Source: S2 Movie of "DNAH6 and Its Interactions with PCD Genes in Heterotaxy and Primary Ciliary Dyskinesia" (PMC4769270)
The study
The authors ask whether DNAH6, predicted to encode an inner dynein arm component, has a role in motile cilia. They lower its expression in cultured human and mouse airway epithelium and in zebrafish embryos, and examine the cilia.

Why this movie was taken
It is the knockdown half of a pair; the companion movie shows cells given control shRNA. Nasal epithelial cells from healthy people were grown as a monolayer, where they lose their cilia, treated with lentivirus carrying DNAH6 shRNA, then moved to suspension culture, which favours regrowth of cilia (usually 7–14 days). Three stacked panels, each labelled "DNAH6 KD", show knockdown epithelium; no control panel is included. The images are greyscale transmitted-light views with no fluorescent marker. Filmed at 200 frames per second and played at 30 (15% of real speed). There is no printed clock. Scale bar 10 µm, in the bottom panel.

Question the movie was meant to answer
What do the cilia on reciliated human airway cells look like, and how do they move, if at all, after DNAH6 knockdown?

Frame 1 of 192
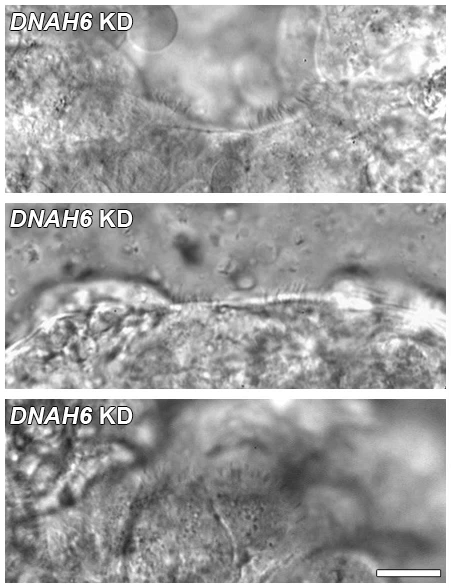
These airway epithelial cells have begun to rebuild motile cilia, but those in view are short and stand in sparse, uneven patches. They line the apical edge beside a fluid-filled hollow in the top panel, the flat surface between two bulging, bare cells in the middle, and a softly focused fringe in the bottom. Against the scale bar most reach roughly 2–3 µm and the tallest about 3.5 µm. Mature human airway cilia are about 6 µm long and densely packed [PMC5510807], but the regrown control shRNA cilia in the companion movie also stand only about 4 µm high, so much of the shortness may come from incomplete regrowth or projection.

Each motile cilium grows from a docked basal body as a 9+2 axoneme, extended at its tip by intraflagellar transport. Outer dynein arms mainly set beat frequency and power; inner arms, where DNAH6 sits along the whole length of human respiratory axonemes [PMC11274998], shape the bend. Together they slide neighbouring doublets, and normal cilia beat at about 7–15 Hz, moving mucus.

The knockdown tests whether cilia regrown with less DNAH6 can assemble and beat. At 200 frames per second, a normal beat would span some 13–30 frames, so motion should be easy to catch, but one frame cannot show it.

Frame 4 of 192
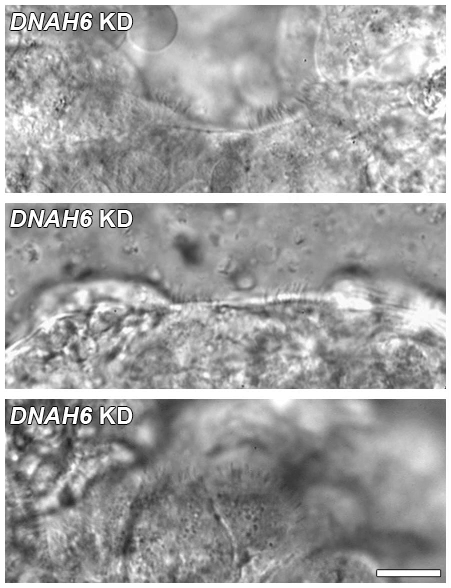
At least one knockdown cilium can move itself: in the softly focused bottom fringe, a short cilium that starts as a compact smudge straightens into a leaning rod within these 15 ms. A neighbour's tip shifts by about 0.1 µm, at the limit of what can be resolved. Straightening this fast fits dynein-driven doublet sliding, although a single movement does not yet make a beat.

The other regrown cilia do not visibly move. Those beside the hollow and on the flat surface keep the same positions and tilt. The interval is only about a tenth to a sixth of a normal beat, so their stillness does not yet prove immotility.

In healthy airway epithelium neighbouring cilia are usually at slightly different phases, so some of any large group should be in mid-stroke. Motion confined to one or two cilia, if it continues, would point to motors that work in only part of the population.

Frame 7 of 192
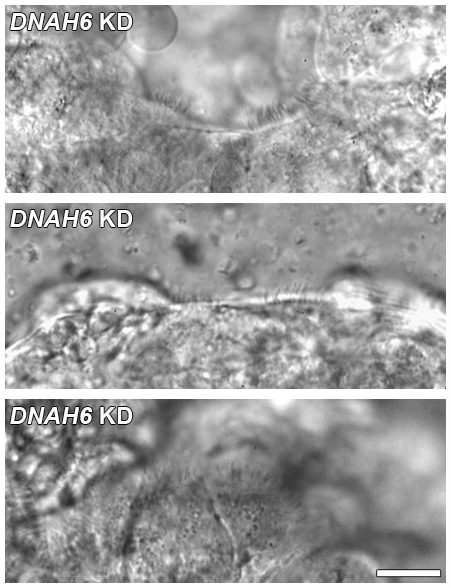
Two cilia in the bottom fringe are moving. One keeps extending into a slanted rod, and the tip of its neighbour travels another 0.1 µm sideways, making about 0.2 µm since the first frame. Both continue in the direction they were already going, as expected of part of a stroke and not of random jitter, so their dyneins are probably sliding doublets.

The cilia in better focus still show no stroke. Beside the hollow, and on the flat surface between the bare cells, they keep their spacing and lean. Only 30 ms have passed since the first frame, less than a third of a 10 Hz beat, so slow or intermittent beating there is not excluded.

Particles suspended just above the middle epithelium hold nearly the same positions. Beating cilia that drive tens of micrometres per second would shift them only about a micrometre or less in 15 ms, so this is weak evidence that the flat patch generates little propulsion.

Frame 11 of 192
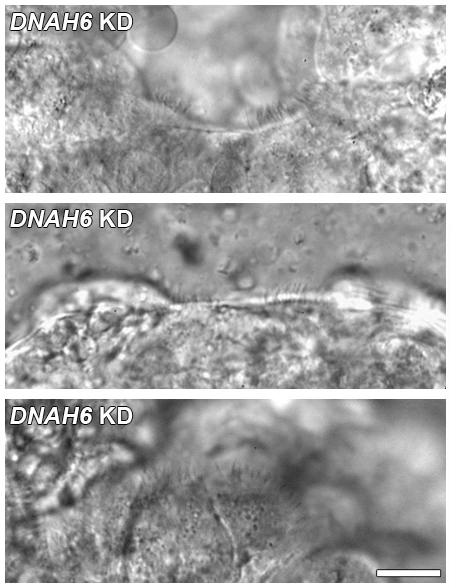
The two active cilia in the bottom fringe carry on with their strokes. One is now fully extended, a slanted rod nearly 3 µm long, and its neighbour's tip has swept a further 0.25 µm sideways in 20 ms, at roughly 12 µm/s. Adjacent cilia therefore have working motors, but they do not move together as they would in a coordinated wave.

The cilia beside the hollow and on the flat apical surface remain still. About 50 ms have passed since the first frame, half a cycle at 10 Hz, so a cilium beating at that rate should by now be at a clearly different part of its stroke. A normal beat in those patches looks unlikely, although beating at a few hertz, pauses or very small bends remain possible.

The still cilia stay straight or tilted without bending, which would fit too little dynein-driven sliding or axonemes whose assembly is incomplete. The mixture of moving and still cilia would fit a knockdown that varies from cell to cell, but this movie does not report DNAH6 levels.

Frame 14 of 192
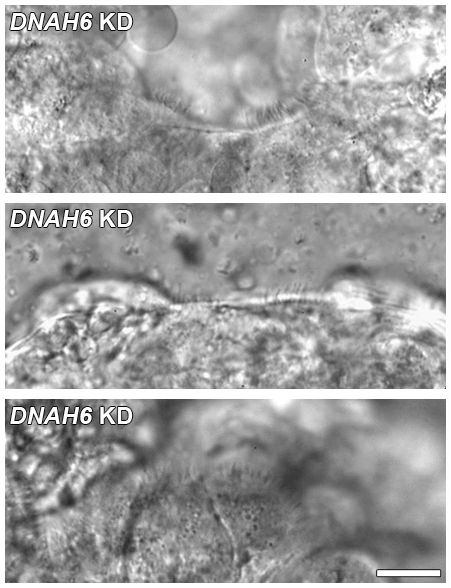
The active fringe cilium now reverses: having stood fully extended, it starts to fold back toward its base, so it shows both an extension and the start of a recovery. Its neighbour, in contrast, has almost stopped at the far end of its sideways swing. The pair are thus at different stages of their cycles, each probably driven by its own dyneins without a shared phase.

Elsewhere the regrown cilia make no stroke. Those at the foot of the bulging bare cell, along the flat apical surface and in the tufts beside the hollow keep essentially the same lean and spacing. The record spans 65 ms, about two-thirds of a 10 Hz cycle, which leaves a normal beat there little room to hide, although beating at a few hertz is still possible.

The particles above the middle epithelium hold their places, so that flat patch shows no sign of pushing fluid. Weak or absent dynein-driven sliding, or axonemes too incomplete to bend, would fit there.

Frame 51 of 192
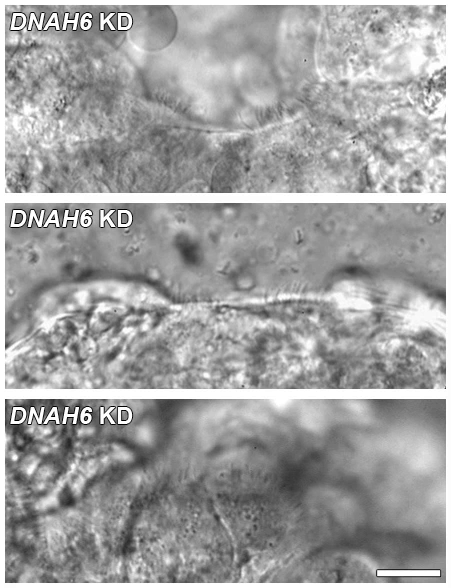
Some knockdown cilia are beating. In these 185 ms one fringe cilium folds until it shows only as a dot, probably because it swings toward or away from the viewer, straightens, and folds again about 145 ms later, near 7 Hz. Its neighbour completes its sideways swing and returns over about 0.6 µm, more slowly, so the two are not coordinated.

Beside the hollow, slender cilia at the margin of one tuft lean progressively toward the apical surface, from about 60° to 45°, carrying their tips roughly a micrometre. An axoneme has a flexural rigidity of at least 500 pN µm² [PMC9592896], so thermal bending would move the tip of a 3.5 µm cilium by only hundredths of a micrometre; slow motor activity is more likely.

The other tuft and the stubs on the flat surface keep their lean and spacing for two and a half cycles at 10 Hz. Particles above the flat surface show no shared drift, whereas 20 µm/s flow would carry them nearly 4 µm. Their small independent shifts look Brownian, so stiff mucus is a less likely reason for the stillness.

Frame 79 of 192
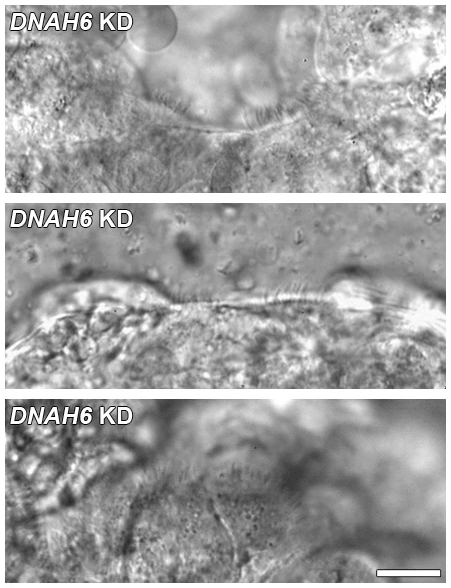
The tuft beside the hollow now shows a bend and a recovery. Its slender margin cilium stays bowed low over the apical surface for most of this interval, then swings back up in its last 50 ms, from about 45° to 60°. The hold followed by a faster return, with a tip path of about a micrometre, is far larger than thermal bending of an axoneme and fits slow, dynein-driven movement, although local fluid motion cannot be excluded.

The bottom fringe keeps beating. The fast cilium folds again 120 ms after its previous fold, near 8 Hz, while its neighbour reaches the far end of its swing for a second time, 255 ms after the first, near 4 Hz. Different rates side by side mean that no common stroke can form.

The stubs along the flat apical surface and the second tuft beside the hollow remain still. Small particles above the middle epithelium change orientation and shift by a few tenths of a micrometre without a common direction, about what Brownian motion gives, whereas a 20 µm/s flow would carry them nearly 3 µm.

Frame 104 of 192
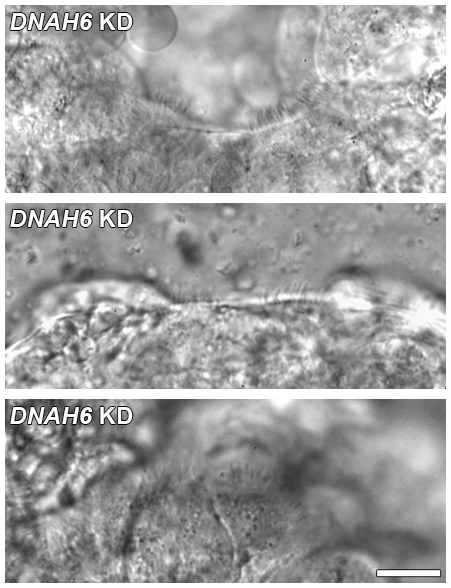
The margin cilium beside the hollow finishes its recovery. It swings up to about 70° and then pauses there, more upright than before, so it has gone through a slow bend and return of roughly 1.5 µm at the tip. Neighbours inside the same tuft also change their spacing and lean, which suggests residual motor activity in several cilia of this group. Knockdown is usually partial, so that would be plausible.

In the bottom fringe the fast cilium folds once more, 135 ms after the last time, and its neighbour swings back to the near end of its path. Both rhythms persist without falling into step.

The other tuft and the stubs on the flat apical surface, including those at the foot of the bare cell, are still not beating 515 ms after the first frame, about five cycles at 10 Hz or one at 2 Hz. Particles above that flat surface turn or shift slightly without shared drift, whereas 20 µm/s flow would carry them 2.5 µm in these 125 ms.

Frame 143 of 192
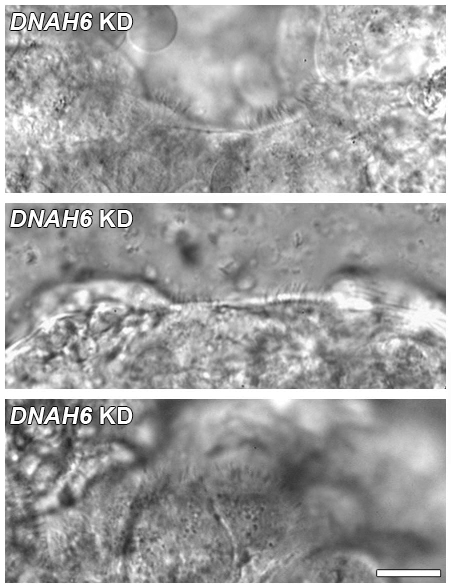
The knockdown epithelium still holds a mixture of slow, fast and motionless cilia 710 ms after the first frame. At the tuft margin beside the hollow, the slender cilia sink gradually back toward the surface over nearly 200 ms, the start of a second lean. This makes the earlier bend and return look like a slow cycle of about 2 Hz or less, not a one-off sway.

The fast fringe cilium folds and straightens again and stands extended now, and its neighbour completes another swing out and back in about 210 ms. Each keeps its own rhythm.

Stubs on the flat apical surface, including those at the foot of the bulging cell, keep their spacing and lean, as does the second tuft. The fluid above them is unpropelled: particles jiggle or rotate without a common direction, whereas 20 µm/s flow would carry them about 4 µm.

Reduced dynein-driven sliding or incomplete axonemes fit the still cilia best. Stressed cells short of ATP could also stall, though that would have to spare cells whose cilia beat.

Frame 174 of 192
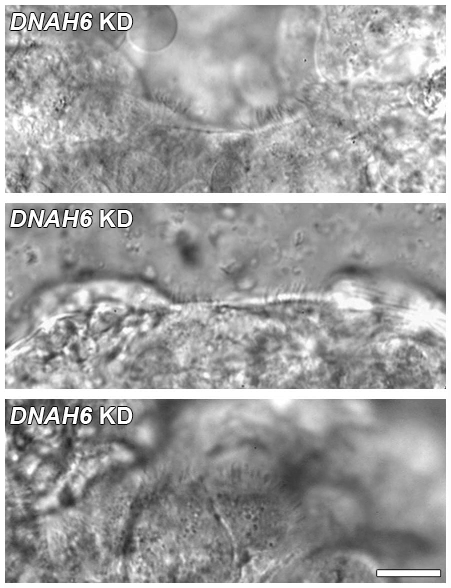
The tuft beside the hollow repeats its lean. In the first 100 ms of this interval the slender margin cilia drop from about 60° to just over 40° and then stay bowed low, much as they were some 550 ms earlier. A repeat at roughly 1.8 Hz, with long holds, is what weak dynein activity might give; it is several times slower than the 7 Hz or so of cilia in the companion control movie.

The fast fringe cilium folds and straightens again, and its neighbour makes another swing, still out of step with it.

The second tuft and the stubs along the flat apical surface hold their spacing and lean after time for more than eight strokes at 10 Hz. The fluid over the flat surface is not being transported: one small particle tumbles while the large dark one stays put, although 20 µm/s flow would carry free particles about 3 µm.

Loss of a subset of inner arms in *Chlamydomonas* alters waveform and slows swimming without stopping the beat [PMC7444499]. Cilia that still beat fit that pattern; the fully still ones hint at a wider defect, though immaturity or cell stress remains possible.

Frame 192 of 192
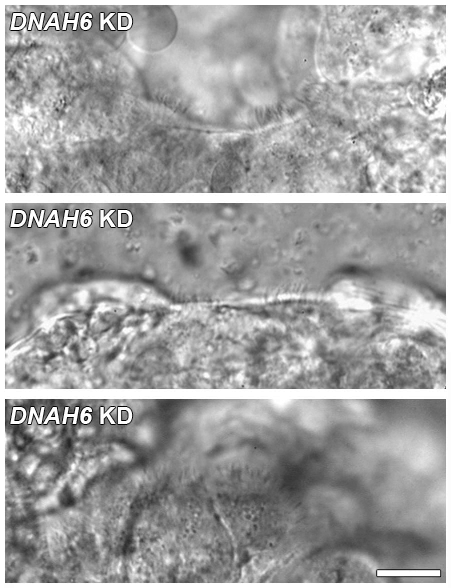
The knockdown epithelium ends the recording with a few cilia beating out of step and most of those in sharp focus still. In these 90 ms the fast fringe cilium folds for the seventh time in the record and straightens again, an average of about 7.5 Hz. Its neighbour swings out and starts back at about 4 Hz. The margin cilia beside the hollow stay bowed, in the hold phase of their slow cycle.

The second tuft and the stubs along the flat apical surface keep their lean, spacing and length, after time for more than nine strokes at 10 Hz. The particles above the middle epithelium stay in place apart from slight jiggling, whereas a 20 µm/s flow would carry them nearly 2 µm.

These cells have therefore built sparse, short cilia whose motility ranges from none to rhythmic but uncoordinated beating. Lower dynein-driven sliding would fit, perhaps with wider assembly defects in the still ones. In the control shRNA movie nearly the whole apical edge beats, so slow regrowth alone is a less likely cause, but only one control field is shown. Staining for DNAH6 and other dynein arms would show what each cilium lacks.

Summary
Airway epithelial cells regrow cilia from docked basal bodies. In a working cilium, dynein arms slide neighbouring doublets, and the axoneme converts sliding into bending that moves fluid. The knockdown cells carry sparse cilia, mostly 2–3 µm and at most about 3.5 µm; mature airway cilia are about 6 µm [PMC5510807]. Over 955 ms their motility is mixed. In the bottom fringe one cilium folds and straightens seven times, about 7.5 Hz, and its neighbour swings through only 0.6 µm at about 4 Hz; others nearby repeat at roughly 3–7 Hz, out of step. Beside the hollow, slender cilia at one tuft margin bend low, recover and bend again at about 1.8 Hz, with tips moving roughly 1.5 µm. The second tuft and the flat-surface stubs stay still to within 0.1 µm. Particles above the flat surface move independently, up to about 1 µm, with no mean drift, so no transport is detectable there; none can be followed over the beating cilia. Weak or uneven dynein-driven sliding would fit, but the movie cannot show it directly.

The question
After DNAH6 knockdown, the regrown cilia in view are sparse and short, and range from immotile to slow or rhythmic but uncoordinated beating. The movie answers the descriptive question well: the flat-surface cilia look alike in frames 1, 51, 143 and 192, while the fringe cilium changes shape within frames 1–17 and the tuft margin differs between frames 51, 104 and 174. In the companion control movie, cilia about 4 µm high beat along nearly the whole apical edge, mostly near 7 Hz. Knockdown therefore goes with fewer moving cilia and smaller, slower or unsynchronised strokes, but not a general loss of beating. It only partly answers whether DNAH6 loss is the cause: the control is one field, DNAH6 levels are not shown, and slow regrowth, cell stress or variable knockdown remain possible.

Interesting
1. Adjacent fringe cilia beat at different rates, about 7.5 and 4 Hz. Sparse cilia may be too far apart to synchronise through the fluid, or may hold different amounts of DNAH6. Confidence is high in the rates, low in the cause. Single-cilium tracking followed by DNAH6 staining of the same cilia would separate these.

2. One tuft beside the hollow moves slowly while another on the same hollow is still. Passive thermal bending is unlikely: with an axonemal rigidity of at least 500 pN µm² [PMC9592896] it would move the tips only hundredths of a micrometre. Weak motors or local fluid motion could drive it. Confidence is high in the movement, moderate that it is active. Recording several seconds before and after ATP depletion, with beads in the hollow, would test this.

3. The still ciliated patch in the middle panel lies between bulging cells without visible cilia. Bulging could reflect stress or blebbing, or simply a different cell type. Confidence is high in the arrangement, low in its cause. Viability dyes, FOXJ1 and acetylated-tubulin staining, time-matched length measurements against control and rescue with shRNA-resistant DNAH6 would help.

